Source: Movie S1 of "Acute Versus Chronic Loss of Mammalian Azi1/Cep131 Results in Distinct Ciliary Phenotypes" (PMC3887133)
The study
The authors examine what Azi1 does in mammalian cells and mice, using siRNA knock-down, a gene-trap mouse line, localisation studies and live imaging.

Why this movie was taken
It belongs to the localisation part, looking at the dynamics of GFP-tagged Azi1 in a living cell. The cell is an NIH-3T3 mouse fibroblast transfected with Azi1-GFP; no knock-down or drug is mentioned. One greyscale panel; bright signal is Azi1-GFP. According to the caption, the bulk of the signal lies at the centrosome, and arrows added by the authors (white or yellow) mark selected Azi1-positive centriolar satellites. Live imaging used a widefield fluorescence microscope with a 100x objective. A related figure also shows microtubules labelled with Map4-RFP; no separate microtubule channel is apparent here, and whether this cell carried that label is not stated. The related figure used 600 ms intervals; it is unsure whether this movie did. No clock is printed; a scale bar is drawn but its length is not given.

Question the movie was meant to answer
How do Azi1-GFP spots behave over time in a living cell, relative to the centrosome?

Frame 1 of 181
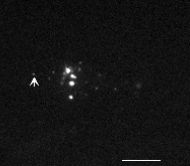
This fibroblast concentrates Azi1-GFP around its centrosome, the centriole pair and surrounding material where many microtubules are anchored by their minus ends. From other work, Azi1/Cep131 also sits on centriolar satellites, non-membranous granules roughly 100 nm across, built on the scaffold protein PCM1, which carry centrosomal and ciliary proteins. Dynein can haul satellites inward along microtubules, and outward runs also occur, so they are thought to regulate protein supply to the centrosome and cilium base. The movie asks whether Azi1 spots travel this way, pausing, switching direction or merging with the central pool.

At the start, most Azi1 is held in four compact bodies in a loose row. The one at one end, ringed by faint granules and short extensions, may be the centrosome with satellites crowded around it, but without a centriole marker I can't assign it firmly. The others could be the second centriole, clustered satellites, or aggregates from overexpressed protein. Much dimmer puncta lie scattered on both sides, and the authors' arrow marks an outlying one, far from the cluster. These are the candidate satellites, each carrying little Azi1 and appearing larger than it is because of diffraction. One frame can't show which are moving or anchored.

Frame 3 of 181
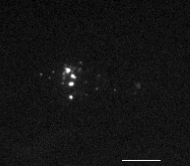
The cell is carrying the arrowed Azi1-positive granule inward. It covers about a fifth of its distance to the bright cluster in two frame intervals, by two similar steps along a nearly straight line. The two dim puncta between it and the cluster barely shift, and the large bodies keep their arrangement, so cell or stage drift can't explain the run.

Repeated, directed steps favour motor transport over diffusion. Dynein is the likely motor if the microtubules here are anchored at the centrosome with their minus ends inward, though neither motor nor track is visible. The step size also fits: if the bar were 5–10 µm and the interval 600 ms, the speed would be roughly 0.8–1.6 µm/s, within the range known for dynein cargo.

The stationary neighbours suggest that the cell moves satellites individually, with others probably tethered or paused. The granule hasn't reached the cluster, so delivery of Azi1 remains unshown.

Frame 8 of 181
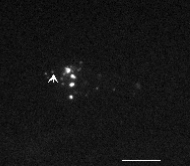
The cell's inward haul of the Azi1 granule stalls. The granule takes one more step, about a sixth of its remaining distance to the bright cluster, by frame 4, then stays essentially in place through frame 8. This run-then-pause behaviour is typical of motor-driven cargo elsewhere: motors may have detached, met an obstacle or been opposed by outward-pulling motors, or the granule may have tethered to another structure.

As that last step occurs, the dimmer of its two neighbours shifts a shorter way outward, over one or two intervals, and then stops close to the granule without visibly merging. Opposite moves argue again against drift and fit bidirectional traffic, perhaps by kinesin outward, though so short a move could be local jostling. At least one neighbour I called stationary was therefore only resting. The newly arrowed punctum, nearer the cluster, has barely moved. The four large bodies keep their arrangement, so no Azi1 delivery is visible.

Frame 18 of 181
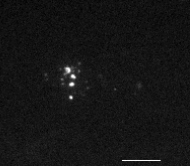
The cell now hauls Azi1 granules inward from opposite sides. The granule arrowed in frame 8 stays put until frame 9, then covers about half its distance to the satellite-ringed body in two successive steps by frame 11, and rests at the edge as a separate spot through frame 18. A punctum on the far side barely moves until frame 11, then jumps over a third of the way toward the bright bodies by frame 13. It then slows, and a small outward shift by frame 18 is uncertain because another dim spot has appeared nearby.

Convergence from both sides supports a radial microtubule array with minus ends inward and dynein as the probable motor. Under the same assumed bar and interval, both bursts are roughly 1–2 µm/s, within dynein's range.

The earlier granule pair and a distant punctum stay put, so runs still start individually. Pausing at the edge suggests capture or tethering near the large body; fusion or Azi1 transfer isn't visible. That body's crescent outline may reflect rearranging satellites or a focus change.

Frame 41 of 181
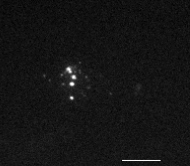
The cell now moves Azi1 granules up to and away from its stores, while most others idle. The brightest granule flanking the row leaves its long rest from about frame 30 and is gone by 33, as the store next to the satellite-ringed one grows a short bridge on that side. This store changes from lobed to round by 36, when a granule of comparable brightness stands just off its opposite side, runs outward in one more interval and parks. Under the same assumed bar and interval that step is roughly 1–2.5 µm/s, fast enough for a motor. A further granule peels off the satellite-ringed store's edge between 36 and 41. Entries and exits can't be matched, so passage over the stores, docking with release, or changes of depth all remain possible; fusion and splitting of satellites are known from other cells (PMC6776500).

Farther out, a punctum jumps about a sixth of the scale bar obliquely inward between 38 and 39. The dimmer member of the stalled pair moves inward by 36, then backs up partway by 41, so the pair had not fused; opposing motors or tethered jiggling could do this.

The satellite-ringed body changes from a crescent to a compact, two-lobed form, probably as crowded Azi1 structures rearrange.

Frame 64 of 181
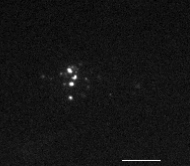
The cell is now reshaping its large Azi1 stores more than it is moving outlying granules. The body next to the satellite-ringed one is rounded until about frame 49, shows two unequal lobes by 53, stretches obliquely by 60 and curves into a kidney shape by 64. The two bodies beyond it hardly change, so a general focus shift is an unlikely cause. This store is therefore probably composite too: two or more Azi1 structures, each near the resolution limit, sliding around one another or tumbling together. Nearby motors could be pulling on them, or loosely linked satellites could be rearranging. A centriole pair changing orientation can't be excluded without a marker.

The lobes are far brighter than any dim punctum, and none is seen docking or leaving, so delivery remains unshown. The satellite-ringed body meanwhile compacts into an oval, with faint granules still shuffling beside it. The outlying punctum that had moved by frame 41 is idle again, consistent with short runs between long rests.

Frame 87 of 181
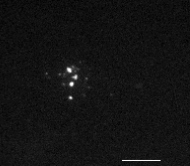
The cell restarts a granule it had left parked. The brighter member of what appears to be the stalled pair holds still until about frame 72, creeps obliquely inward over two or three successive steps by 79, then nearly stops, ending about a sixth closer to the satellite-ringed body. Under the same assumed bar and interval, it averages only about 0.1–0.25 µm/s, far slower than the earlier bursts. This could be motor pulling interrupted by pauses or resisted by tethers or opposing motors; drift of its track is also possible. Its dimmer partner edges slightly outward, so they approach without visibly merging.

The kidney-shaped store keeps deforming, from oblique and elongated to three-cornered by 83–87. Its three lobes suggest at least three crowded Azi1 structures, which makes a lone centriole pair turning a less likely explanation. The next body changes from a broad to a tilted oval, while the last hardly alters. Local rearrangement therefore still fits best, without visible Azi1 delivery.

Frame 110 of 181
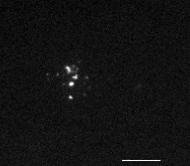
The cell's Azi1 store that I called satellite-ringed unfolds again: its compact oval lengthens from about frame 99 and bends into a crescent by 110, like the one seen at frame 18. Its earlier compaction was therefore reversible, arguing against fusion into one mass and for several Azi1 structures that stay linked while motors or jostling reshape them. A focus change is a poor explanation, because the end body stays compact and the three-cornered store keeps its lobes. The body between those two flips between upright and tilted ovals, so it too may hold more than one unit.

Outward traffic also occurs. A punctum flanking the crescent store shifts away from it, mostly between frames 95 and 99, closing about a fifth of its gap to a stationary outer spot. Kinesin could pull it, though a shifting track or tether is possible for so short a move. On the far side, the distant punctum that had parked since its oblique jump appears to take off inward: it is smeared and displaced toward the stores at frame 97, a faint trace lies farther in at 98, and it is lost by 99. The blur fits a fast run, but the trace is near the noise, so loss of focus during a shorter move is possible; its arrival at any store isn't visible.

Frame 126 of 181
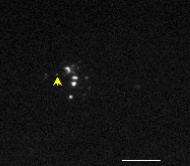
The cell brings a parked granule into contact with a large Azi1 store. The faint granule long held beside the brightest body edges inward at frame 113; at 114 its separate spot is gone and the body bulges and leans toward its side, then is rounded again within one or two intervals. This is the clearest candidate for docking, perhaps with the granule absorbed or pulled behind the body. Overlap in depth could look the same, and the store is so bright that any gain of Azi1 can't be read.

The three-cornered store becomes a tilted pair of lobes by 118, then two clearly resolved lobes lying crosswise by 121, whose gap narrows again by 126. This supports separate units that move together while staying close. It weakens my count of at least three, since a third may now overlap or lie out of focus, or two uneven units may have produced the corners.

The brightest body also shifts sideways beneath that pair mainly between 123 and 126, while the end body holds still. That rules out drift and shows that a large store can be displaced, perhaps by motors or a moving microtubule. The newly arrowed granule, which had moved outward earlier, stays nearly in place, so its outward move has paused.

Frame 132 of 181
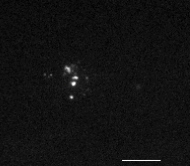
The cell restarts outward transport of the granule arrowed in frame 126, whose earlier outward move had paused. It creeps away from the stores until about frame 129, then runs in larger successive steps through 132, closing nearly half its gap to the outer spot. Under the same assumed bar and interval, the fast phase is roughly 0.3–0.7 µm/s. Sustained steps strengthen the case for plus-end-directed transport, probably by kinesin if microtubule plus ends point outward here.

The outer spot is accompanied by a fainter punctum, which appears to jump inward between frames 131 and 132 while the brighter one holds nearly still. Oppositely moving neighbours suggest that the cell selects direction granule by granule, though the punctum is dim enough that its identity is uncertain.

The crescent store becomes more angular and the two-lobed store bows slightly, consistent with continued local rearrangement. The travelling granules remain separate, with no visible Azi1 delivery.

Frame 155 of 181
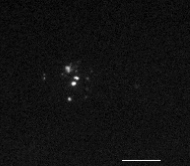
The cell's outward run now ends in capture-like behaviour. The arrowed Azi1 granule reaches the outer spot's neighbourhood by frame 134, forming an oblique line with the outer spot and the fainter third punctum. It stays roughly one and a half times as bright as the outer spot, so the two can probably be told apart. The runner approaches, retreats and returns between frames 140 and 151, and the line swings until the two lie crosswise to the inward–outward axis by 155. The outer spot stays fixed throughout, so it may mark a tether or microtubule crossing, with the runner tugged by opposing motors or riding a bending track. The third punctum closes on the runner and is no longer distinct after about frame 147, while the runner afterwards looks somewhat brighter; that favours overlap or fusion over loss of focus, without separating the two.

The end body, steady until now, shifts outward mainly between frames 132 and 136, then settles by about 145 while the brightest body ends nearly where it began. Not even this store is permanently anchored. The two-lobed store tilts and the crescent one becomes wedge-shaped, continuing their local rearrangement.

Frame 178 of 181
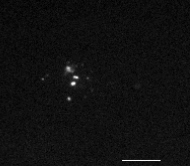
The cell now pulls apart the outer granule pair after a long stretch of swaying together, and the one that leaves is the spot that had seemed the anchor. The dimmer outer spot, fixed until about frame 169, edges outward by 170, then moves inward by about an eighth of the scale bar, mostly between 173 and 175, before stopping. Its brighter partner, probably the earlier runner, ends almost where it had been since frame 163. The pair had therefore not fused, and the outer spot was held only for a time. A weak tether giving way, or dynein winning over opposing motors, could explain the separation. Under the same assumed bar and interval, the fast part is roughly 0.4–0.8 µm/s, quick enough for a motor, though so short a move could still be a bending track.

Faint granules between this pair and the wedge-shaped store smear at frame 166, and at 167 a dim arm appears on the store's near side. A spot is resolved at the arm's tip again at 170–172, so this looks more like a granule drawn to the store's edge than one absorbed, and Azi1 transfer isn't visible. The store itself stays branched around a brighter core, consistent with loosely linked satellites, while the other large bodies largely hold position.

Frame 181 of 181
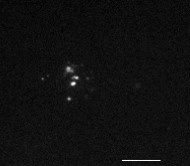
The cell is still loosening one of its large Azi1 stores as the movie ends. The two-lobed store beside the brightest body lets a dim third lobe show at its end by frame 180, giving a small arch that persists in 181. No approaching granule is seen, and the brightest body keeps its shape, so an existing unit was probably pulled or rotated out of overlap. A unit rising into focus is also possible. This restores my count of at least three Azi1 structures there, which I doubted at frame 126.

The outer pair stays apart with little further movement, so the separation ends in another pause, and the wedge-shaped store changes only slightly.

Overall, this cell keeps most Azi1 in central stores that deform without dispersing, while dim granules make brief inward or outward runs between long rests. That fits motor-driven satellites. Granules met or left the stores a few times, most clearly around frames 33–37 and 114, but whether Azi1 passed between them, or reached the centrosome, can't be told.

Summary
This fibroblast keeps most of its Azi1-GFP in four bright central stores and a little in dim, scattered puncta, probably PCM1-based satellites. In other work, dynein and kinesin move satellites along microtubules.

Here, one granule ran inward in steps (frames 1–4), then stalled. Another ran inward (frames 9–11) and parked beside the satellite-ringed store, while a far-side punctum also jumped inward (frames 11–13). Around frames 30–41 a bright flanking granule vanished against the stores and others left them, one running outward in a single fast step (36–37). At frame 114 a parked granule touched the brightest store and was not seen again. The arrowed granule ran outward (frames 126–134) to an outer spot and swayed beside it; the outer spot then moved away inward (frames 173–175).

The stores stayed central but changed shape: the satellite-ringed one went from crescent to oval to crescent (frames 18, 87, 110), and its neighbour from kidney to three-cornered to two lobes (frames 64, 87, 121). At 600 ms per frame, which is unconfirmed, this spans about 108 seconds.

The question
The movie answers it partly. Azi1 puncta alternate long rests with brief, individually started runs, both inward (frames 1–4, 9–11) and outward (frames 36–37, 129–134), while the central stores deform without dispersing. Neighbours that stay still or move oppositely exclude drift, and repeated steps favour motor transport over diffusion for the runs. In other cells too, only a minority of satellites make long directed runs (PMC6776500).

Motors and tracks are not visible, and speeds are uncertain because interval and bar length are unconfirmed. The caption places most signal at the centrosome, but no marker shows which store contains it. Inward therefore means toward the stores. Granules made contact with stores, but Azi1 transfer can't be read. All stores dim together, by roughly a fifth to a half, so bleaching probably hides any net exchange. One cell with overexpressed protein cannot show how typical this is.

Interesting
1. The large stores behave as linked units. Lobes separate and close again (frames 87, 121, 126, 181), suggesting tethered satellites or centrioles rather than fused masses. I am moderately sure; overlap and focus could mislead. Fast three-dimensional super-resolution imaging with centrin and PCM1 markers would test it, as would brief nocodazole treatment.

2. Granules may hold each other temporarily. A runner stopped beside the outer spot and swayed with it for some 40 frames, yet it was the formerly fixed spot that left. A microtubule crossing or a satellite–satellite tether could hold such a pair. My confidence is low to moderate, since identity rests on their different brightness. Imaging microtubules and PCM1 together, then depleting PCM1, would help.

3. The stores may take up and release granules. One granule met the brightest store, which bulged toward it and rounded up again (frames 113–116), and granules left the stores after another disappeared there (frames 33–41). Satellites fuse and split with each other and the centrosome in other cells (PMC6776500). I am moderately sure of contact, and unsure of exchange. Photoactivating single granules, with unsaturated z-stacks, would test it.

